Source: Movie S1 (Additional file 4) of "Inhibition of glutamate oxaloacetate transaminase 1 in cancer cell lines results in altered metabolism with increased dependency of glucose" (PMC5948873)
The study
The authors remove or reduce the metabolic enzyme GOT1 (glutamate oxaloacetate transaminase 1, which interconverts aspartate and oxaloacetate) in cultured human cancer cell lines, using CRISPR/Cas9 knockout in 143B osteosarcoma cells and siRNA knock-down in 143B and A549 cells, and test how the cells respond to changes in nutrient supply.

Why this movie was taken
It follows cells after a medium change. In the related experiments, cells were grown for 4 days without changing the medium, so that it became nutrient-depleted, and the old medium was then replaced; here the replacement is fresh glucose-free DMEM. A companion movie uses fresh DMEM with 4.5 g/L glucose. The caption does not name the cells; from the text they are most likely GOT1-null 143B cells. Single panel, transmitted light, with no fluorescent marker described; the brownish-pink tint is not explained as a label. No clock or scale bar is visible, and the frame interval and scale are not stated.

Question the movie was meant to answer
Does the morphology or arrangement of the cells change after the medium is replaced with glucose-free medium, and if so, how and when?

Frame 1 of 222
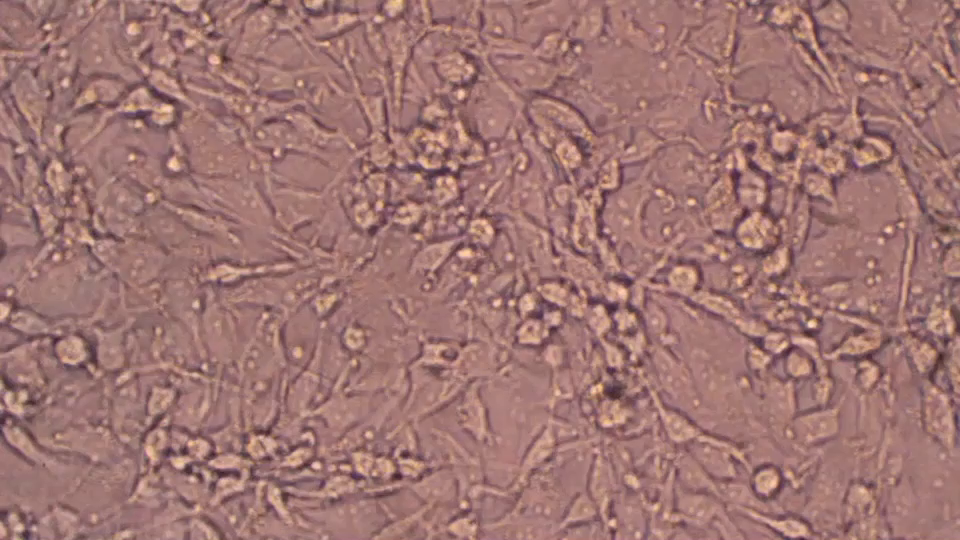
These are cultured human cancer cells, most likely 143B osteosarcoma cells lacking GOT1, living as an adherent layer in which integrin adhesions and the actin cytoskeleton hold each cell spread against the dish. GOT1 normally interconverts aspartate and oxaloacetate in the cytosol, supplying aspartate for nucleotide synthesis and, through the malate-aspartate shuttle, helping to carry electrons from cytosolic NADH into mitochondria so that glycolysis keeps its NAD+. Without it, cells probably have less flexibility when fuels run short. Here depleted medium is replaced with fresh medium that restores amino acids but not glucose, asking whether that is enough to keep the cells spread and attached.

The population starts out mixed and probably already stressed by starvation. Many cells remain anchored, some flat and polygonal, others drawn into spindles with long, thin processes that reach their neighbours, so adhesion and cytoskeletal tension persist. Others have rounded up and gathered in refractile clumps and rows on or among the spread cells, which shows reduced spreading. Some of these have knobbly outlines that could be blebs, and small round bodies around them may be fragments of dead cells. A single frame cannot separate dying cells from mitotic or merely loosely attached ones.

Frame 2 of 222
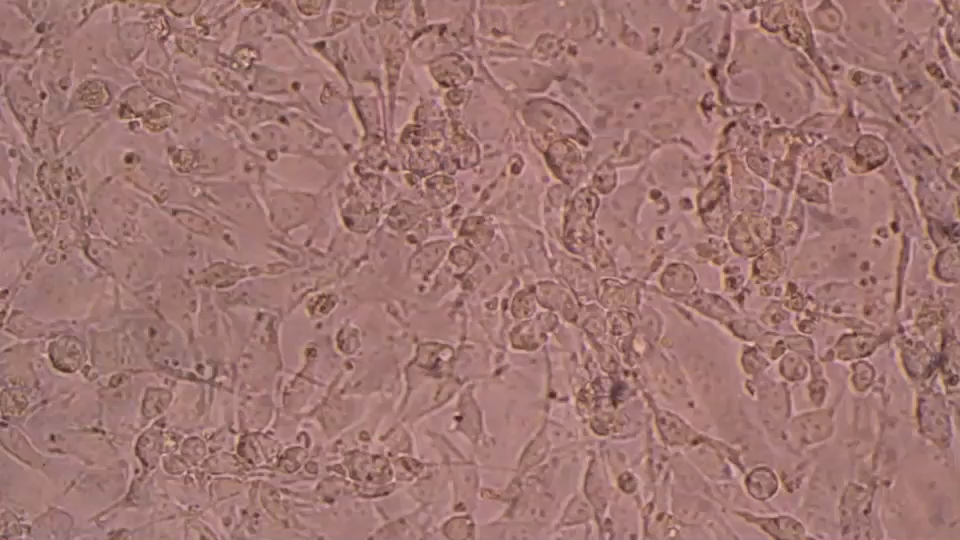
The layer stays anchored and no cell can be said to have changed shape: the same clumps, rounded cells and long straight processes keep their positions, so adhesions hold and there is no mass detachment. What differs is the focal plane, which has shifted and reversed cell contrast. A lens-shaped cell at the edge of one clump now looks almost spherical, and the pointed cell below it looks oval, but this plane probably cuts through their thick bodies and leaves their thin, tapered margins out of view. Rounding that was really due to weakened adhesion and cortical actomyosin contraction would pull in margins and expose substrate between neighbours, and no such gaps open.

For the same reason, the apparent thinning of processes and loss of refractility cannot be read as recovery or death. The new plane does help with one question: it weakens my earlier bleb reading, since several knobbly outlines now resolve as smooth, round cells packed together.

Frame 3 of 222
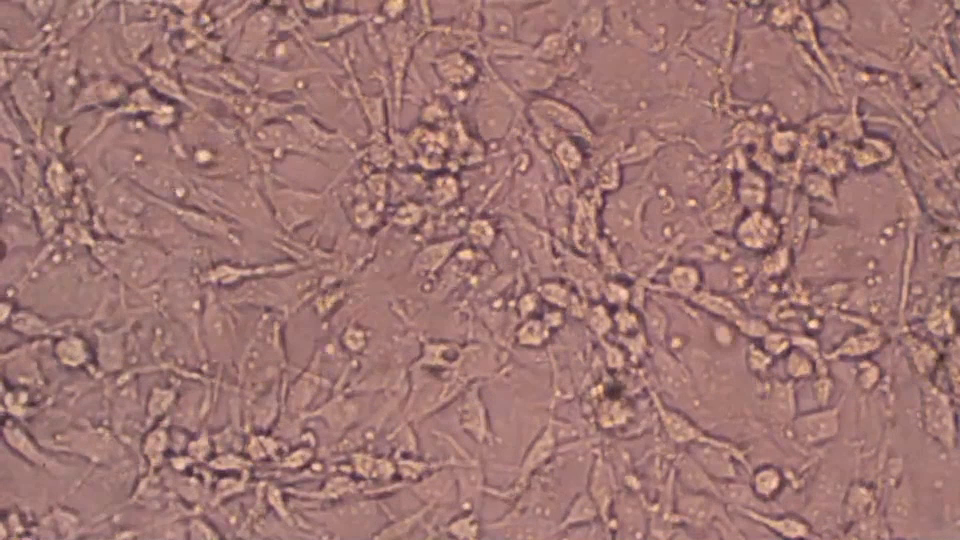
The adherent layer is holding on: the same clumps, straight processes and polygonal cells stay in place, with no mass detachment or wholesale retraction. Integrin adhesions and cytoskeletal tension therefore still hold most cells, probably fuelled by reserves or by amino acids such as glutamine oxidised in mitochondria.

Focus has returned to near its first plane, and the lens-shaped cell at the clump edge and the pointed cell below it show their tapered outlines again. The brighter, more refractile look of the rounded cells likewise follows the focus change and is not evidence of new rounding.

One large rounded cell in the right-hand clump has a coarse, lobed surface. It was already coarse at the start, and in the intervening focal plane it resolved as overlapping rounded outlines, so cells stacked on each other explain the texture better than new blebbing, and death cannot be concluded.

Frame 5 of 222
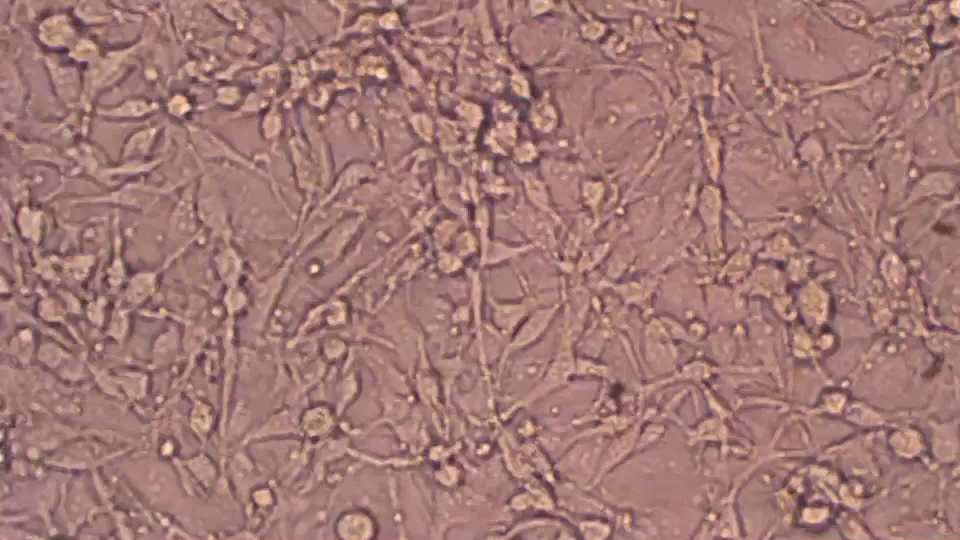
The cells now in view are a different part of the culture, or possibly a different dish, so none of the new positions or shapes can be read as migration or remodelling: the whole layer is replaced in a single step, with no clump or process carried over. Just before the switch the original cells held their shapes, and the knobbly cell kept its outline, which gives no support to active blebbing.

The new area shows a similar mixture. Many spindle and polygonal cells remain anchored, some aligned end to end in long cords, where contacts and cytoskeletal tension probably keep them stretched. Others sit rounded in refractile clumps. Adhesion and partial rounding therefore coexist here too, consistent with a stressed, uneven population, but this is not evidence of a response to glucose-free medium.

My earlier notes assumed the first frames followed the medium change; they could instead precede it, so this field needs its own baseline.

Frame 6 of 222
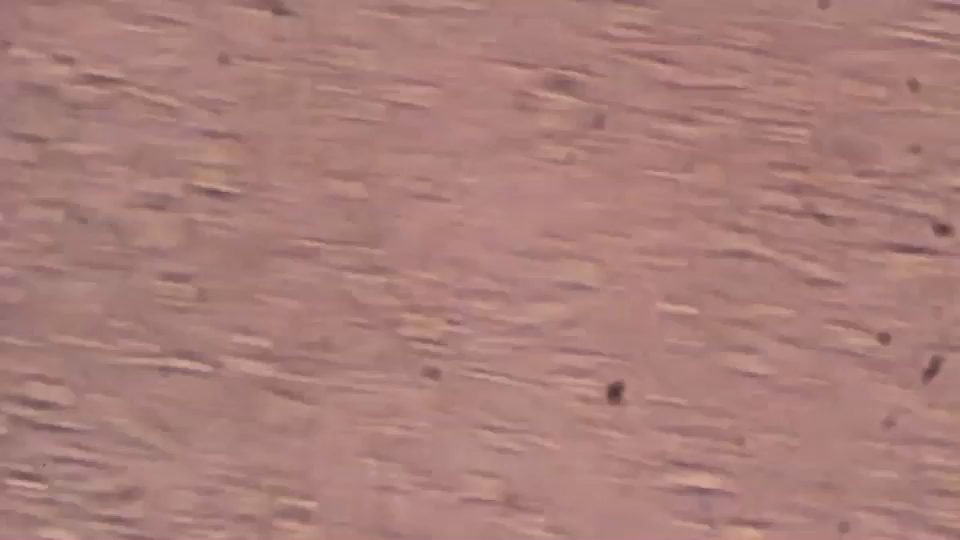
The cells show no readable response here: the whole layer is smeared into parallel streaks because the dish is moving under the lens. Dark specks that were already present keep their exact places and stay fairly sharp, so they belong to the optics rather than to the culture and are not dead cells or debris. The streaks should not be read as cells elongating, aligning or being swept off by flow. Adherent cells remodel their actin and adhesions over minutes to hours, and would not all turn in one direction at once.

This supports my last note that the earlier jump was a change of field, and makes a survey of different areas of one culture more likely than a switch of dish, though it does not prove it. Whether the cells stayed anchored can be judged only when the view settles, and any new arrangement may simply be a different, unevenly stressed patch, not an effect of glucose-free medium.

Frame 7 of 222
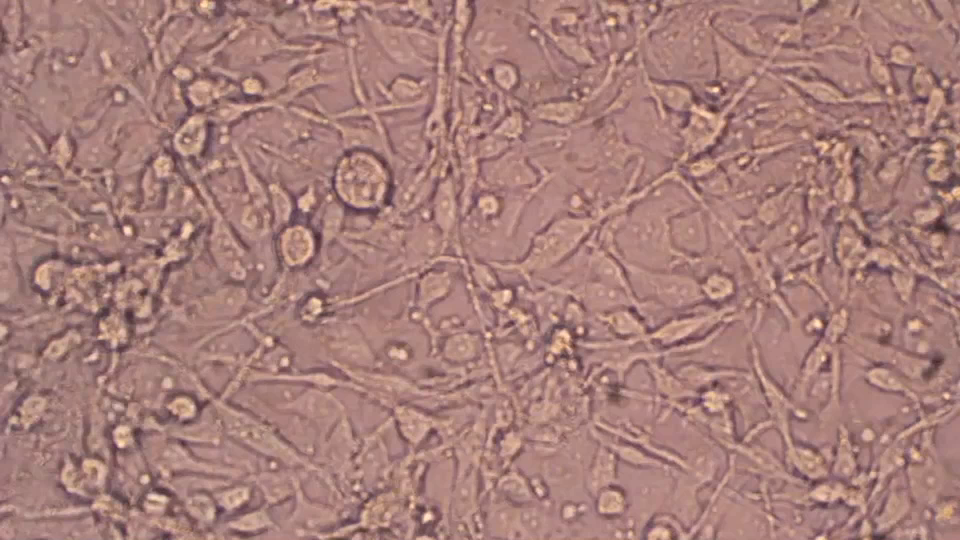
Most cells here are still anchored: with the view settled, many are thin spindles whose long processes meet at branching junctions and join into cords, between flatter cells that are only faintly outlined. Processes this long and straight need attachment at their ends and a supporting cytoskeleton, so many cells probably still have enough ATP to maintain both. The bare substrate between them may mean that neighbours have retracted or been lost, but sparse growth would look the same.

Other cells are rounded, and a granular clump beside the spindles contains small, irregular bodies, probably dying cells and fragments. One much larger round cell holds several rounded compartments. It could be vacuolated, multinucleate or have engulfed a neighbour, which glucose starvation promotes in some other cancer lines, or it could be a tight cluster.

This arrangement appeared through stage movement, so it is a starting state for this patch and says nothing yet about a response to glucose-free medium.

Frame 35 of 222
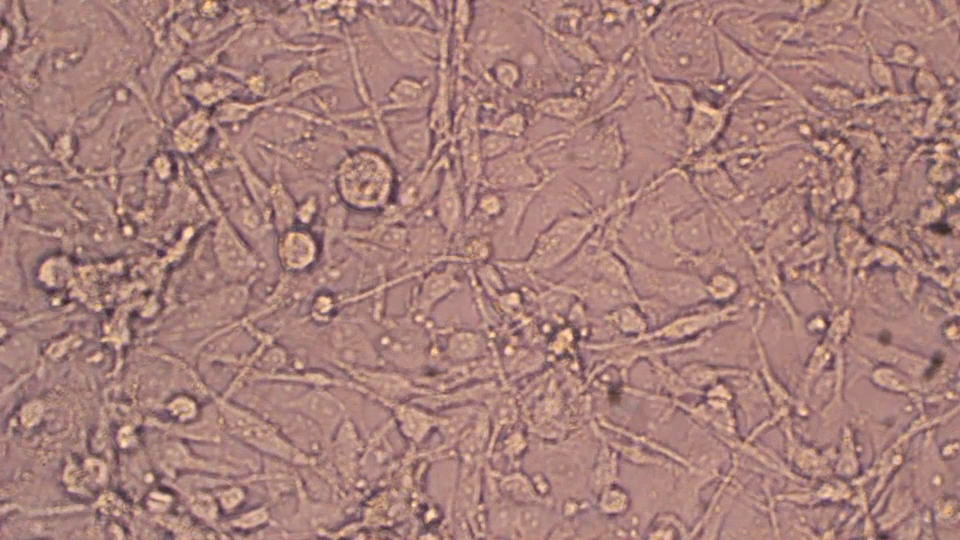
The layer remains anchored and is remodelling only locally. The cords, straight processes and granular clump hold their places, so most cells still have the adhesions and cytoskeletal support to stay stretched, and this first settled interval shows no collective rounding or detachment.

A few cells do change gradually. The star-shaped cell in the upper right becomes a fuller polygon between its processes, and some flat cells show clearer or differently shaped borders in nearby gaps. This could be lamellipodial spreading by actin polymerisation, probably supported by amino-acid oxidation, though a small focus change also sharpens faint edges. It also favours my earlier alternative that the apparently bare spaces are partly covered by thin cells.

Small bright bodies between the cells shift or vanish, as loose fragments would. A larger, granular round body comes in over the long process from about frame 24 and slides along it through the central cord junction, passing over cells without disturbing them. It is therefore a loosely attached object, probably a dying cell or a cluster of fragments. The large compartmented cell persists without dividing. No response specific to missing glucose is evident yet.

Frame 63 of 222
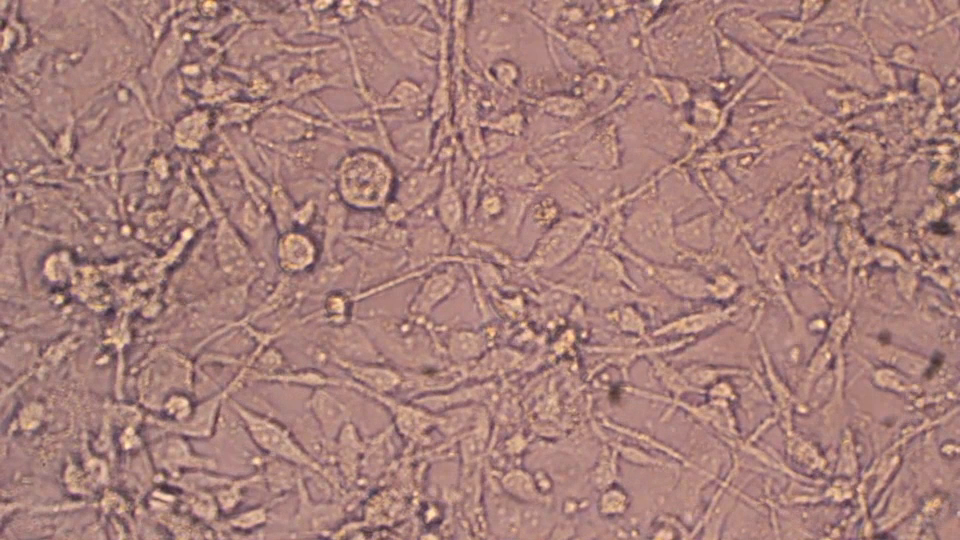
Individual cells keep remodelling while the network as a whole holds: the cords, granular clumps and large compartmented cell stay in place, with no mass detachment or rounding.

The granular round body clears the central cord junction and keeps moving toward the upper right into the neighbouring gap, more slowly than when it came in along the process, while the cord beneath stays continuous. It is probably a loosely attached dying cell or cluster of fragments carried by fluid or by moving neighbours, though blebbing motility is possible.

The small rounded cell at the left end of the long process creeps toward the junction, so the process shortens but remains straight. Adhesion slippage with actomyosin contraction would explain this. The star-shaped cell also narrows, its body condensing toward its upper side and partly reversing its earlier filling-out, while a lower-left spindle becomes better defined. Such mixed, reversible changes suggest working cytoskeletons, not a uniform response to missing glucose.

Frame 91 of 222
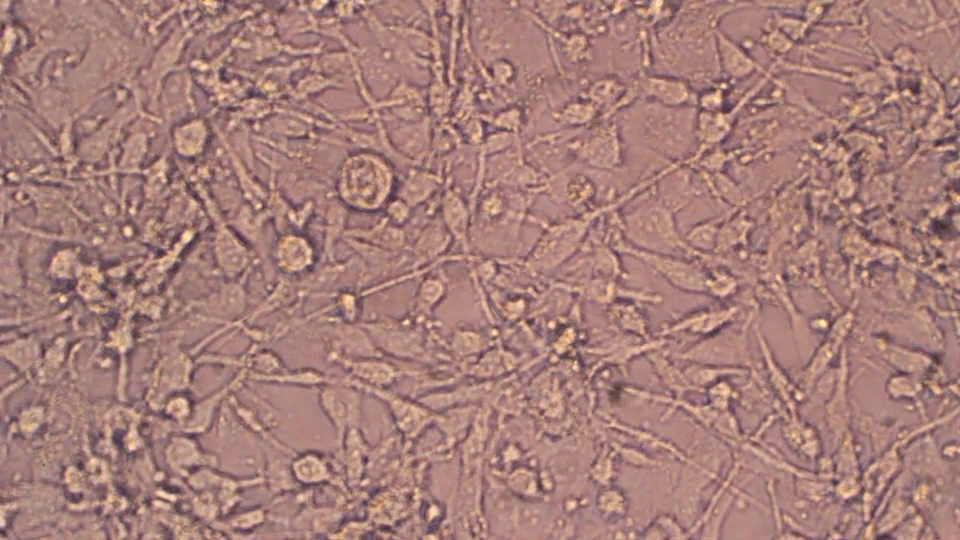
A few cells are contracting and moving along their own axes while the network still holds. The lower-left spindle draws its body toward its lower-right end, steadily loses its taper and finishes as a compact, nearly round cell. A slender, spindle-shaped element follows it out from beside the polygonal cell, joined or nearly joined to it by a thin strand. It could be a second migrating cell or part of the first cell's stretched tail. Either way, rear adhesions are probably releasing as actomyosin pulls the body forward, which requires ATP; the final rounding could instead be early mitosis or injury.

The polygonal cell also narrows, and clearer substrate opens between these cells, so here local retraction outweighs spreading. The granular body keeps drifting toward the upper right along the cord, without settling or spreading, while the large compartmented cell stays put.

Rounding remains confined to a few cells, so this is not yet a layer-wide response to glucose-free medium.

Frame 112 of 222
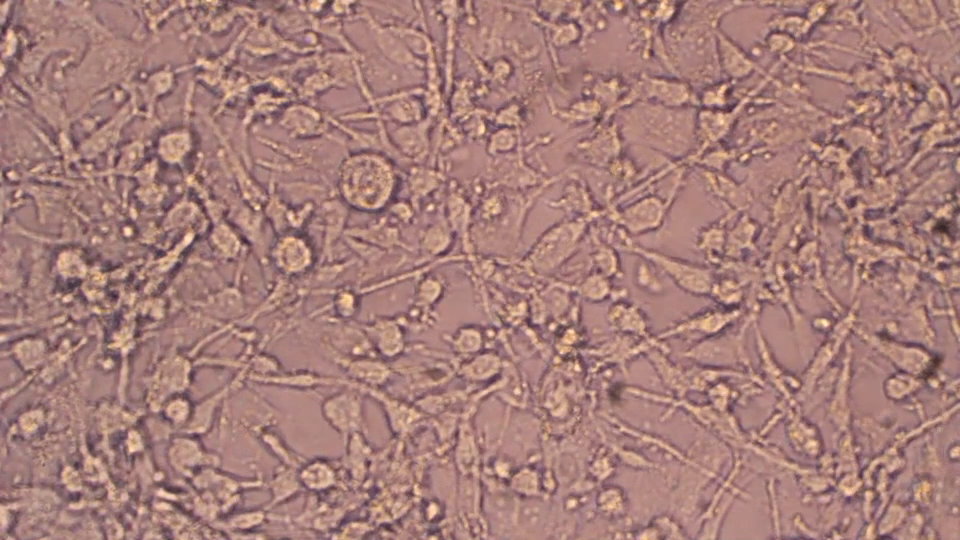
More flat cells are now drawing in their margins and becoming compact, so the rounding I had described as confined to a few cells is spreading across this patch, though it is still uneven. Below the long process and around the central junction, several faint cells become round or oval with sharp outlines. A broad cell beside the upper-right cord shrinks to a small polygon held by thin processes, leaving clear substrate beside it. Left of the large compartmented cell, another flat cell gradually becomes compact and granular.

Because these changes build up progressively while the cords and nearby processes hold, detachment by flow is unlikely. Thin lamellae are probably losing adhesion or actin-driven protrusion while cortical actomyosin still contracts. Missing glucose is one possible reason, through low ATP or aspartate, but flat cells in the companion movie with glucose also draw in and open clear gaps, so damage from the earlier depletion, or the medium change and imaging themselves, fit as well.

The large cell stays round, undivided and the same size, and its dark pockets and granules rearrange slowly, as shifting contents or slow rotation would do.

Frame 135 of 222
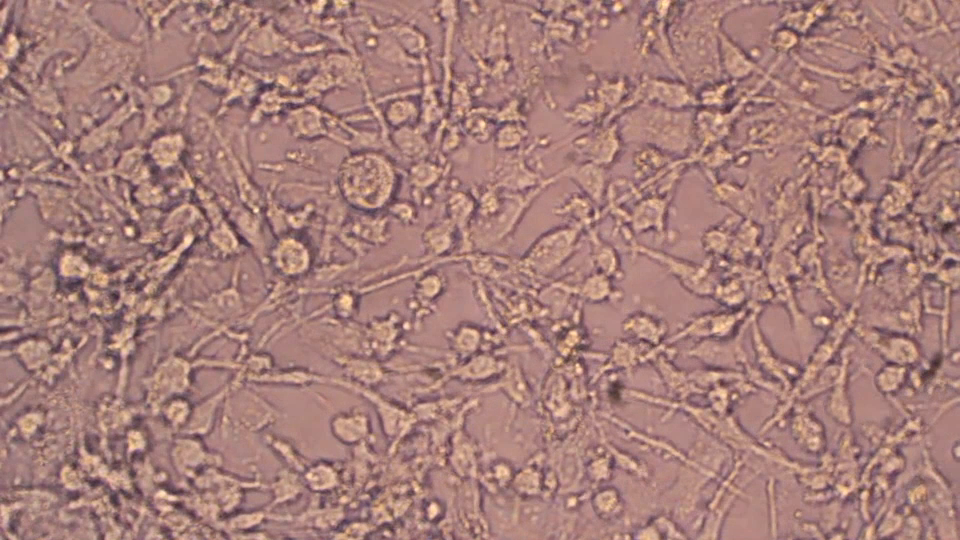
Retraction now reaches the crowded right side, where cells pull in their margins and open clear substrate between the strands that remain. A round, granular cell emerges there midway through the interval, then becomes ragged in outline instead of re-spreading. This could be blebbing or early breakdown, although neighbours lying over it could give the same edge. Nearby, the faint sheet between two straight processes narrows and the processes draw together into one thick strand, consistent with lost lamellae and continued actomyosin tension.

Below the long process, one smooth, compact cell becomes irregular and granular, while the flat cell nearer the lower edge tightens into a rounded body. Rounding in some cells is thus giving way to disorganised shapes, which makes mitosis a poorer explanation for those and injury more likely.

The main cords still hold, so attachment is failing cell by cell. The large cell stays round and keeps its size, with dark pockets still visible among its granules, so it has not visibly broken down.

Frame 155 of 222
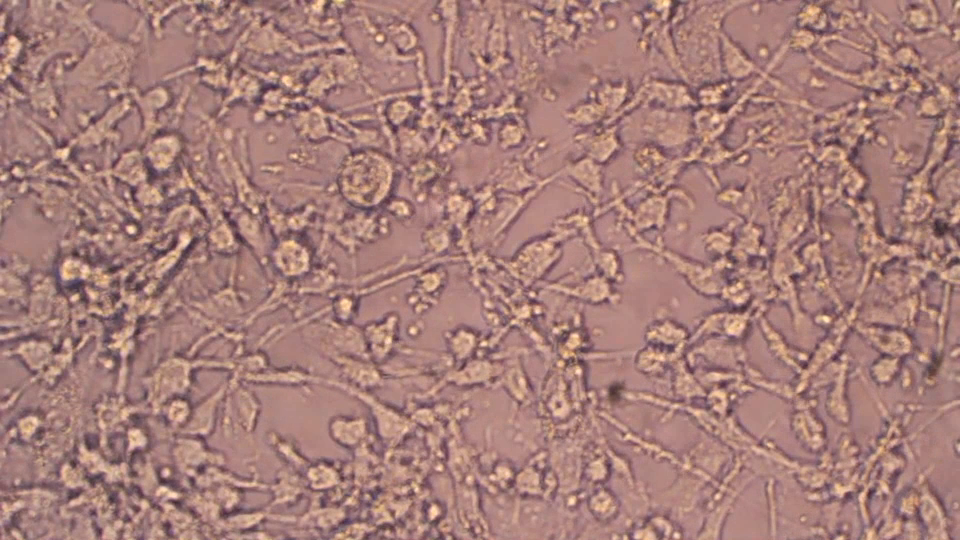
The tension network is now failing at individual processes as well as at cell margins. In the gap on the crowded right side, a straight process gradually shortens to an isolated stub, while neighbouring cells draw into a thick strand and the gap widens. Further left, a compact cell acquires a hooked process midway through the interval, probably a strand whose far end lost its anchorage and recoiled. Released adhesions under continued actomyosin contraction would explain both, with ATP shortage without glucose a plausible but untested cause.

Retraction also continues elsewhere: the faint flat cell between the lower-left processes narrows to a small polygon. Below the long process, a round cell becomes more ragged and granular, with small bodies beside it, which suggests blebbing or fragmentation, although death is not proven. The neighbour just right of the large cell instead draws in its faint margin and gains a brighter, sharper rim as it becomes compact.

The large cell remains round with mixed pockets and granules, which gives no sign of breakdown. The main cords still hold.

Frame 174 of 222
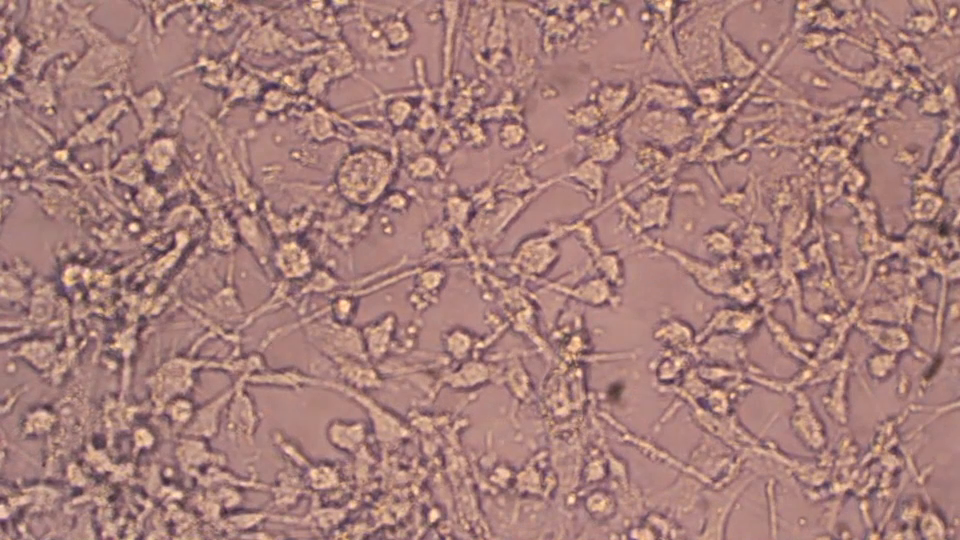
Attachment keeps failing cell by cell, while the main cords still hold. The process that ran rightward from beside the lower central cluster is withdrawn from its left end, leaving clear substrate, and a neighbouring cord bends near its far end. Loss of anchorage under continuing actomyosin pull would explain both. The tapered cell at the central junction draws into a fuller oval but keeps its connecting strands, so contraction is outpacing full detachment.

On the crowded right side, the upper end of a long flat cell gradually breaks into small granules, while its lower process thins. This fits blebbing or local disintegration, possibly from energy failure, though debris settling on it could look similar.

The large cell, whose size had been steady, now begins to shrink slightly while staying close to round, its surface coarsely granular. Water loss, contraction of its cortex or a slow loss of contents could each do this. The neighbour to its right finishes rounding, with a clear, bright rim.

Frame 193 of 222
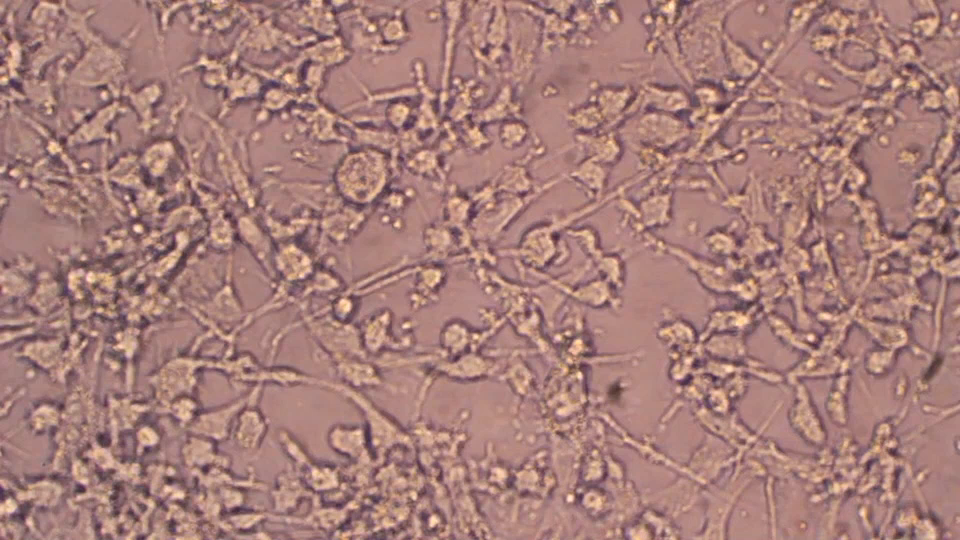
Cells continue to pull in one by one, while their anchoring strands often outlast the cell body. Beneath the lower-left cord, the tapered cell steadily shortens and ends as a ragged, granular oval hanging from a thin strand. The tapered cell at the central junction likewise rounds up further, yet stays tethered. A thick, arched strand that joined its upper-right cord to two neighbours thins at the cord end and pulls away to a tapered tip, and a faint, curved lobe appears along the rounding cell's right side, perhaps a bleb or the remnant of a thin margin. Actomyosin contraction with loss of broad adhesions would leave such tethers as retraction fibres and free others. The granular surface of the hanging cell probably reflects injury, though death is not shown.

Not every cell is collapsing: the fan-shaped cell above that cord stays spread, and below the long process one cell tapers at both ends, with a long curved process now clear at its left. Some of these strands may simply be exposed as neighbours retract.

The large cell is still round, undivided and granular, but continues to shrink slowly. Uneven reserves or accumulated damage could explain this staggered decline; glucose lack remains unproven as its cause.

